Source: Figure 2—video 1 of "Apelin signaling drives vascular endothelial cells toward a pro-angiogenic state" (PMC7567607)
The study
The authors use zebrafish mutants, morpholinos, cell transplantation and live imaging, plus cultured human endothelial cells, to test what Apelin signaling (a secreted peptide and its receptors) does when endothelial cells form new vessels.

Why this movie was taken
It is the wild-type reference, related to Figure 2A, for a companion movie of an Apelin receptor mutant. It shows a living Tg(fli1a:EGFP) embryo, untreated as far as stated, in which blood vessel endothelial cells are green. The region is the trunk, where intersegmental vessels sprout from the dorsal aorta; the cell leading a sprout is called the tip cell. Single panel, confocal, about 23 to 32 hours post fertilization. The printed clock runs from 0 to about 9 h 36 min; with about 96 distinct frames this is roughly 6 min per frame (calculated, not stated). Scale bar 20 µm. A colour bar marked Time is at bottom right. Orientation is not stated.

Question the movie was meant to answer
How do vessel sprouts and the cells leading them look and behave over time in a wild-type embryo?

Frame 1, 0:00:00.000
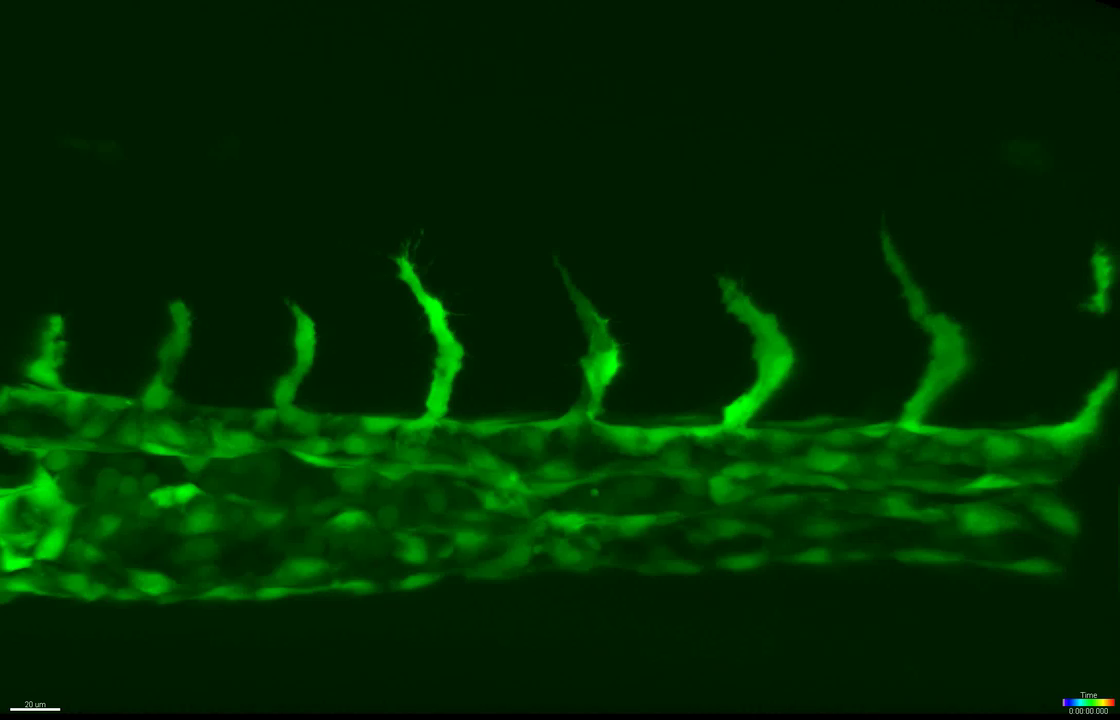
Endothelial cells in this trunk are building the intersegmental vessels by angiogenesis, and fli1a-driven EGFP fills their cytoplasm. The axial vessels run along the trunk, with the dorsal aorta uppermost and the venous compartment beneath. From other work, Vegfa signaling draws cells out of the aorta between somites, while Dll4/Notch signaling limits how many become tip cells. A tip cell leads, stalk cells follow, and neighbouring sprouts later join dorsally as the dorsal longitudinal anastomotic vessel. The study asks whether Apelin peptides and their receptors contribute to this; this embryo supplies the wild-type pace and tip-cell behaviour for comparison with a receptor mutant.

Sprouting is already under way but incomplete: one sprout per segment rises from the aortic roof, and none has joined a neighbour. Several leading cells bear fine filopodia, the protrusions that explore surrounding tissue. Lengths range from roughly 35 to 85 µm, with the shorter sprouts at one end of the row. Because trunk segments mature head to tail, that end is probably posterior, and the sprouts' shared bend, following the chevron-shaped somite boundaries, fits this. In one sprout, a bright basal portion meets a dimmer leading portion, suggesting at least two cells. Cytoplasmic EGFP alone cannot show whether the sprouts have open lumens.

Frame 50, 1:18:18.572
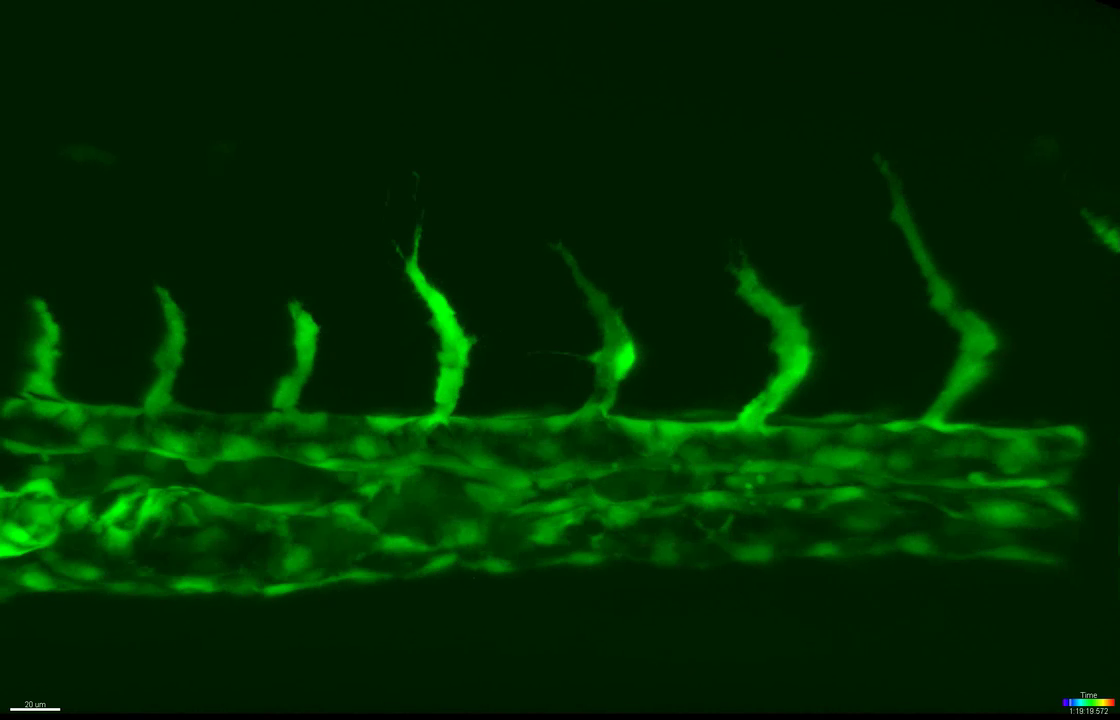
The sprouts are climbing dorsally at unequal rates, and the brightest sprout's leading cell probably divides as it climbs. By 0:48 that cell had lost its tapered front, shortening the sprout by roughly 15 µm, and its cytoplasm had gathered into two rounded, very bright masses split by a thin dark cleft, as expected for mitotic rounding and cytokinesis. A few filopodia still pointed dorsally. In other zebrafish sprouts, dividing tip cells likewise round up while their filopodia stay active (PMC4610218). By 1:04 the front had re-extended, and it later sent a filopodium some 35 µm ahead. Two cells in tandem thus probably occupy the upper sprout now, although without a nuclear or junction marker a contraction that exposed an older cell border remains possible.

Over about 1.3 h the longest sprout gained roughly 20 to 25 µm and narrowed distally, while most others gained only about 5 to 10 µm. In the two-tone sprout, the bright basal portion kept its position behind the dim leader, supporting separate cells. A lateral filopodium appeared there, withdrew, and returned about 25 µm long, so exploration is not restricted to the tip.

No sprouts have joined. The trunk's shift carried the base of the sprout at the advanced end out of view, leaving only its leading part at the edge; it did not regress. Below, cells of the venous compartment rearranged, probably remodeling the plexus.

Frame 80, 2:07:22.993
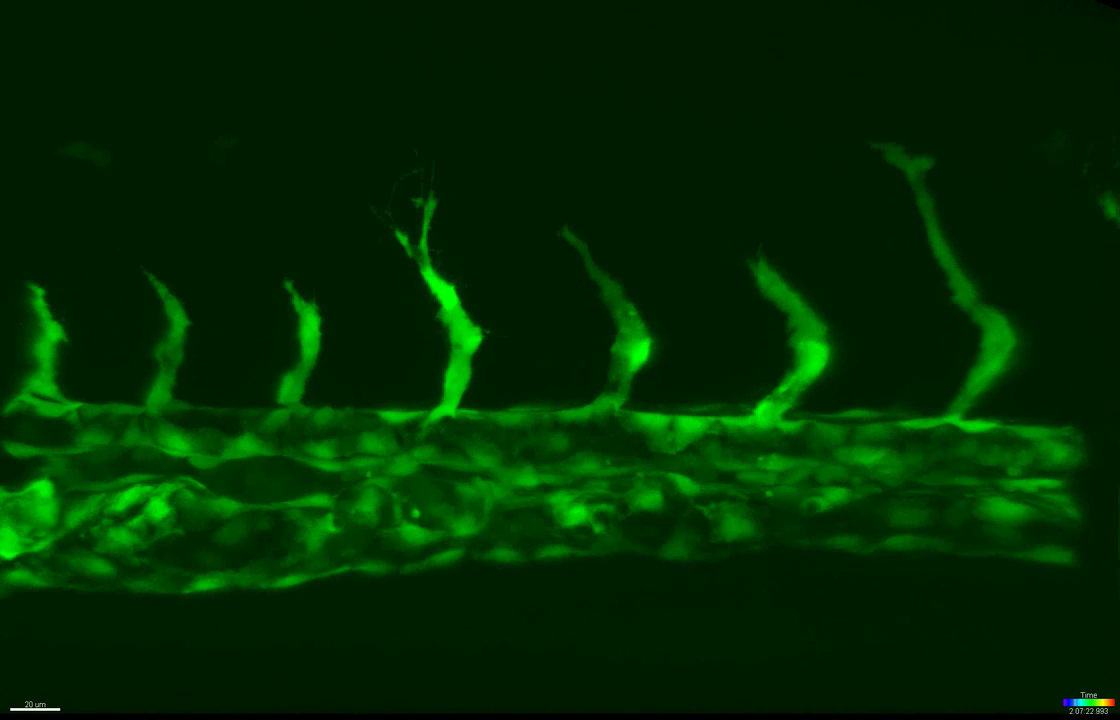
The longest sprout's leading cell has largely stopped climbing and is spreading sideways. Over about 49 minutes its end advanced only a few micrometres but opened from a single point into a roughly 25 µm crosspiece: a clear arm toward the less advanced neighbour and a stub toward the other. This is probably the first step toward the dorsal longitudinal anastomotic vessel, although neither side has met a partner.

The brightest sprout's leading end has also forked, lower down, into two filopodia-bearing branches. The fork persisted and thickened, so these are sustained protrusions. Both branches rise from the brighter upper cell, whose lower border sharpened against a dimmer cell behind it, so one daughter of the probable division is perhaps testing two routes while its sister trails. Cytoplasmic EGFP cannot confirm the border as a junction. The three shortest sprouts each gained about 5 to 8 µm and became more pointed, while the two-tone sprout barely lengthened. Its lateral filopodium withdrew early without making a branch, which suggests that exploration off the main path was not stabilized.

In the venous compartment, cells briefly formed a small ring that then lost its shape, consistent with continuing plexus rearrangement.

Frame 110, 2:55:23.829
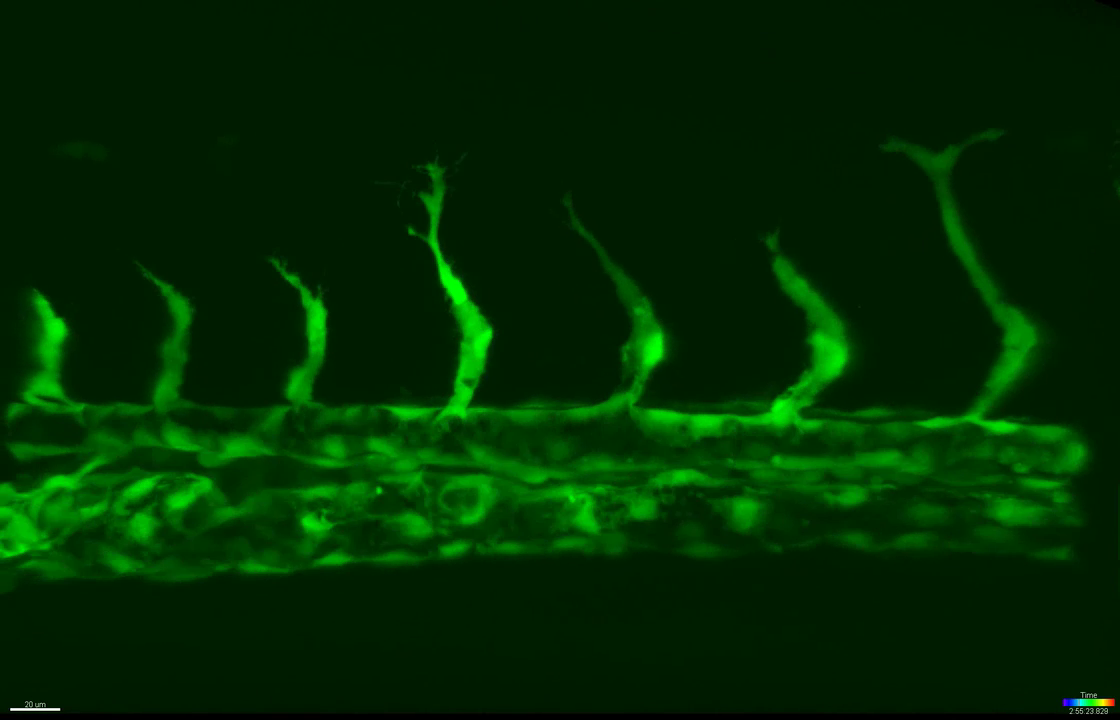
The longest sprout's leading cell is committing to lateral growth. The arm toward the neighbour at the more advanced end of the row, only a stub before, extended late in the interval to about 25 µm, while the opposite arm held. The resulting T-shape spans nearly 50 µm and strengthens the reading of early anastomotic vessel formation, but neither arm has met a partner.

The brightest sprout is resolving its fork: the dorsal branch advanced about 12 µm, thickened and kept its filopodia, while the side branch shortened. Cytoplasm is probably flowing into the protrusion with firmer adhesion or stronger guidance cues.

In the two-tone sprout, the leader resumed climbing, gaining about 14 µm and thinning, while the bright basal portion stayed put. The leader is thus stretching ahead faster than the cell behind follows. Other sprouts gained about 5 to 12 µm, except the shortest, which stalled.

Venous cells formed a ring roughly 20 µm across, probably bounding a plexus space.

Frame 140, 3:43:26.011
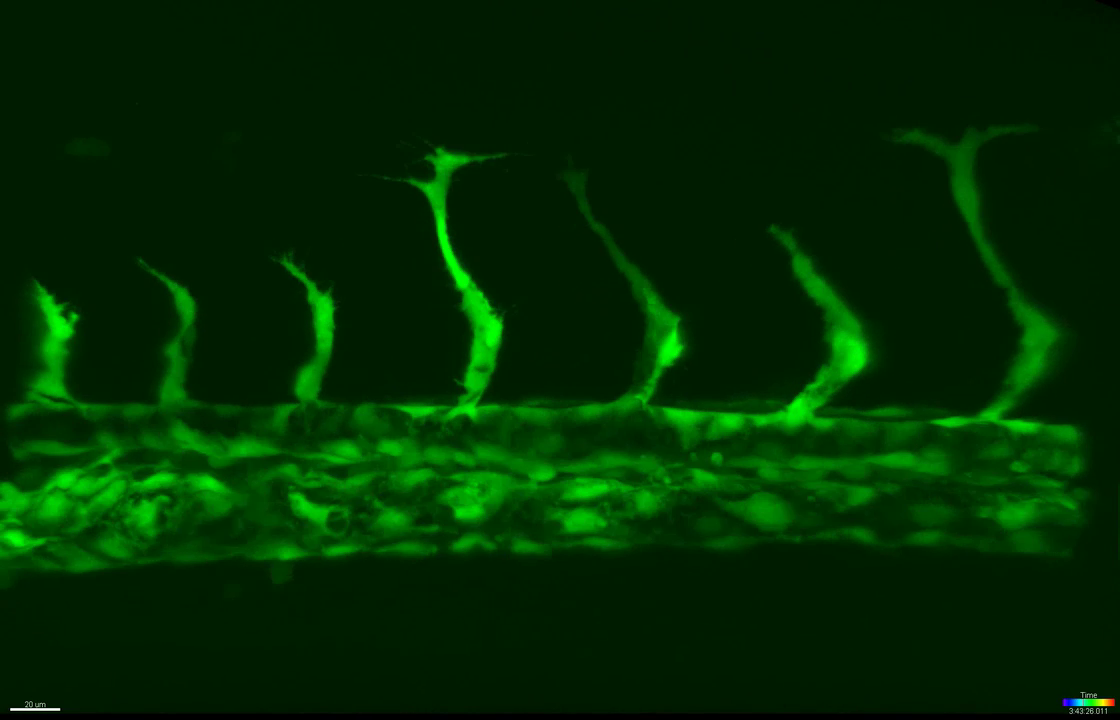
A second leading cell has switched from climbing to lateral growth. The brightest sprout's end rose only about 3 to 5 µm, but its tip spread into arms with long filopodia that together span about 60 µm or more. Its lower fork disappeared as the undivided shaft came to reach higher, so the branch point probably moved dorsally as cytoplasm filled in below it. The arms opened at nearly the same height as the longest sprout's T, suggesting a shared dorsal positional cue or barrier rather than independent decisions.

The longest sprout's arms each gained about 5 µm. The two-tone leader climbed about 9 µm and fanned at its end; its body is still roughly 20 µm from the bright arm, but the faintest filopodia have come within 10 µm. No sprouts have joined. The bright cell behind that leader remained at the bend.

The endmost of the short sprouts probably went through its own division. By 3:12 its leading cell had drawn back by roughly 5 to 10 µm into a compact bright mass, at 3:28 the mass had two lobes marked off by a notch, and by 3:43 it had re-extended and bristled with protrusions. This repeats the brightest sprout's earlier sequence but shows no clear cleft, so a simple retraction remains possible.

The venous ring filled in and lost its outline, so that plexus space was not stable.

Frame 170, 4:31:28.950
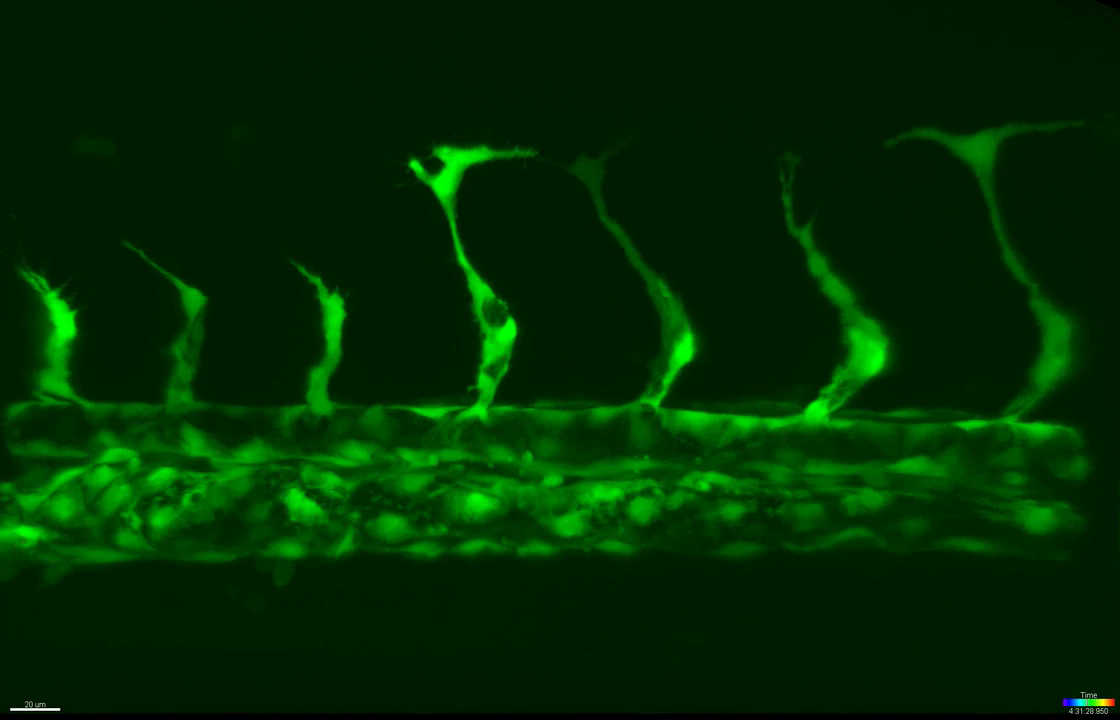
The brightest sprout's lead cell and the two-tone leader are now closing on each other, probably the first pairing toward the dorsal longitudinal anastomotic vessel. The bright arm thickened and lengthened while the dim leader broadened and sent a faint process to meet it; their filopodia now appear to touch or nearly touch. A projection cannot prove contact, and no continuous vessel joins them.

The sprout between the two-tone and longest ones surged about 28 µm dorsally, mostly in the second half, on a thin, branched process that brought its tip near the height where others spread. This supports the shared dorsal cue. The longest sprout's arms each gained roughly 10 µm but remain unpaired. The three shortest sprouts mostly kept probing.

At the brightest sprout's bend, side protrusions formed a fringe, then an approximately 10 µm dark opening appeared late; it could be a vacuole, an early lumen or a gap between cells. A venous ring appeared briefly and vanished, possibly a rounded cell rather than a plexus space.

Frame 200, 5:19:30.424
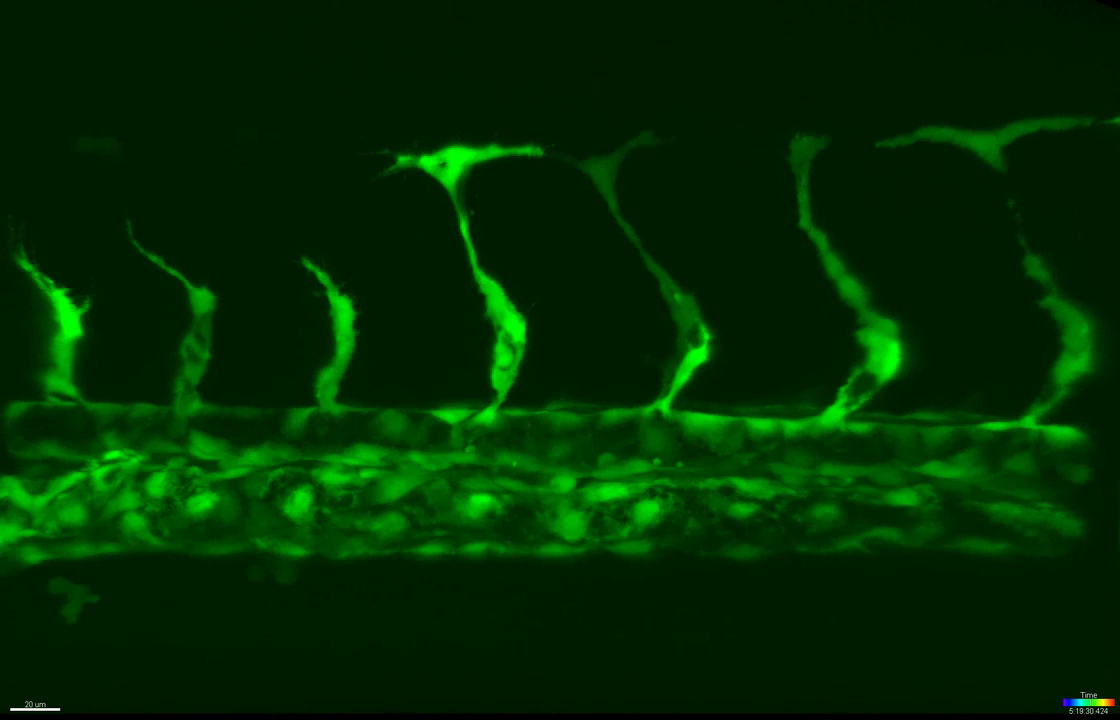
The longest sprout's lead cell is pulling away from the cell behind it while its lateral arms grow. Their connecting shaft thinned over the second half of the interval, then became beaded with dark gaps. The rear cell kept its place, its upper end now ragged. The connection may have broken, or be a strand too thin to detect; tension from the spreading arms could draw it out. The arm nearing the advanced end of the row lengthened about 5 to 10 µm and now almost reaches a neighbouring process entering the field.

The brightest sprout and the two-tone leader are making the first lasting dorsal link. From about 4:47 a faint unbroken line joined the bright arm to the leader's process, and it grew stronger in each later image, as expected if filopodial contact is widening into cell contact; EGFP does not show junctions. The two-tone leader also extended its far arm by roughly 12 µm toward the next sprout, whose tip rose about 7 µm and fanned at the shared dorsal level as its side branches disappeared.

In the brightest sprout, the bend opening closed by 4:47, so that space was not stable. Its two dorsal prongs joined around a hole that then shrank, leaving a consolidated arm. In the sprout next to the longest, a dark space about 10 µm across opened between bright walls just above the aorta, possibly early lumen or a vacuole. The three shortest sprouts mostly kept probing.

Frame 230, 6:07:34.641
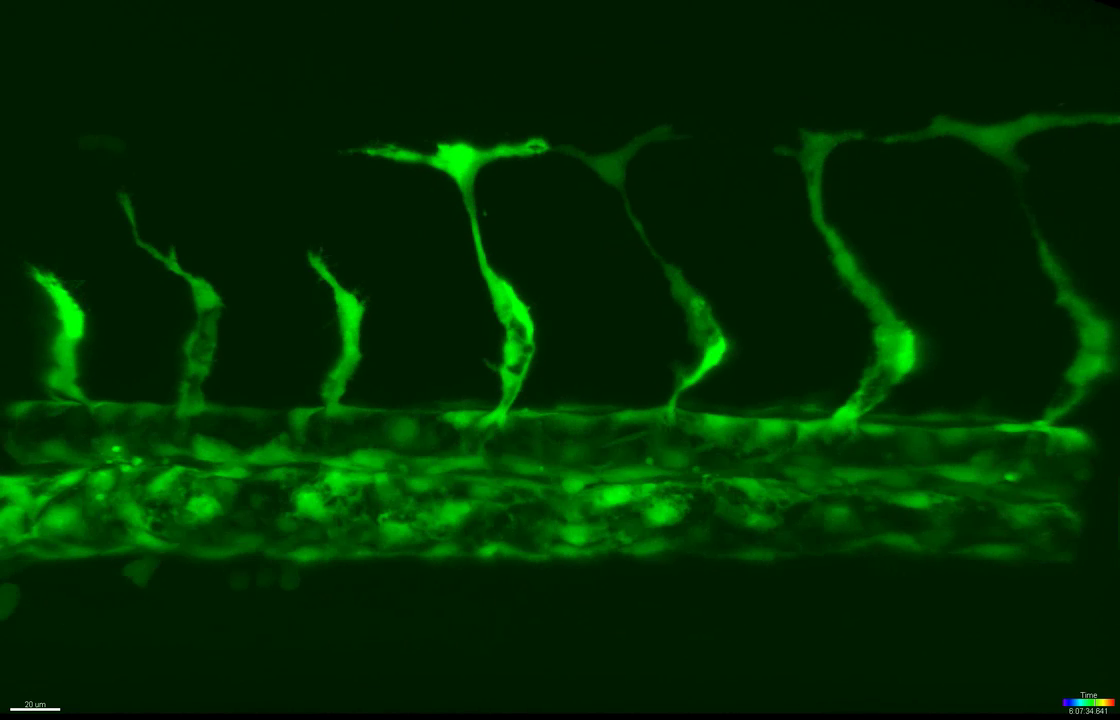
The lead cells are assembling the dorsal longitudinal anastomotic vessel from both sides. The line between the brightest sprout and the two-tone leader stayed unbroken and roughly doubled its brightness above background. By 5:36 the longest sprout's arm had also merged in projection with the process at the advanced end. On its other side, the neighbouring sprout's fanned tip opened into a T, and its arm cut the gap to the longest sprout's arm from about 20 to under 5 µm, crossed only by a barely detectable strand, so contact there is not clear.

In the longest sprout, the rear cell's end climbed about 10 µm and a faint continuous strand now reaches the leader. This weakens the idea of a lasting break, although the strand could have re-formed. The two-tone sprout's dim shaft thinned between a dorsal mass and one at the bend, so its dim part may be two cells pulling apart, or one stretched cell.

The brightest sprout's outward arm lengthened about 15 µm. Several dark spaces enlarged near its bend, the one above the aorta in the sprout beside the longest persisted, and others opened in the shaft of a climbing short sprout; early lumen or vacuoles could explain them. Among the short sprouts, one gained about 10 µm while the endmost withdrew its filopodia late.

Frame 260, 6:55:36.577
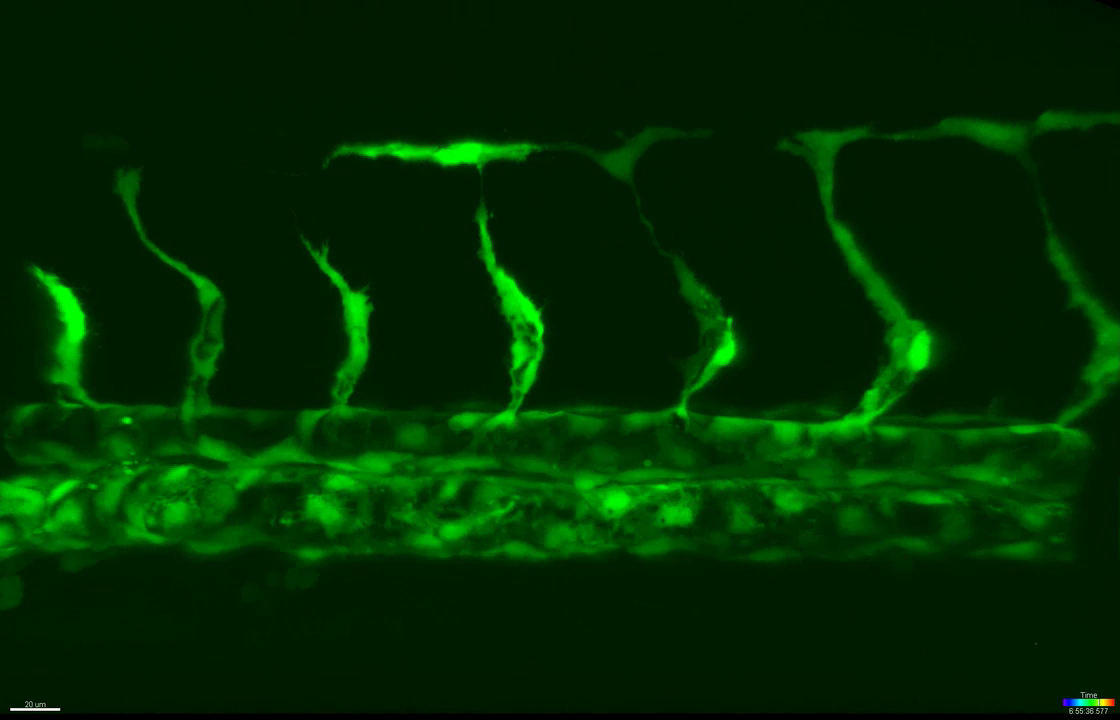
The brightest sprout's lead cell is separating from the cell behind it and settling into the dorsal longitudinal anastomotic vessel. Their shaft first thinned, then its upper stretch faded almost abruptly while the lead cell flattened from a triangle into a bar along the trunk. A hair-thin strand is visible again and the rear cell's end has climbed slightly, so the connection is probably stretched thin or re-formed rather than permanently lost. The two-tone and longest sprouts show similar thin links, suggesting that lateral tension outpaces the rear cells' advance.

The longest sprout and its neighbour have bridged their gap: the barely detectable strand brightened into a continuous arm. The line between the brightest and two-tone sprouts held, and the process at the advanced end still overlaps the longest sprout's other arm, so the advanced sprouts now lack only one connection. There the two-tone leader's far arm gained about 10 µm but remains unpaired. Cytoplasmic EGFP cannot show junctions at any of these sites.

Among the short sprouts, the one already climbing rose another 10 µm and broadened at its tip; elongated dark spaces in its shaft may be early lumen or vacuoles, as may the persistent space above the aorta in the sprout beside the longest. The endmost barely advanced.

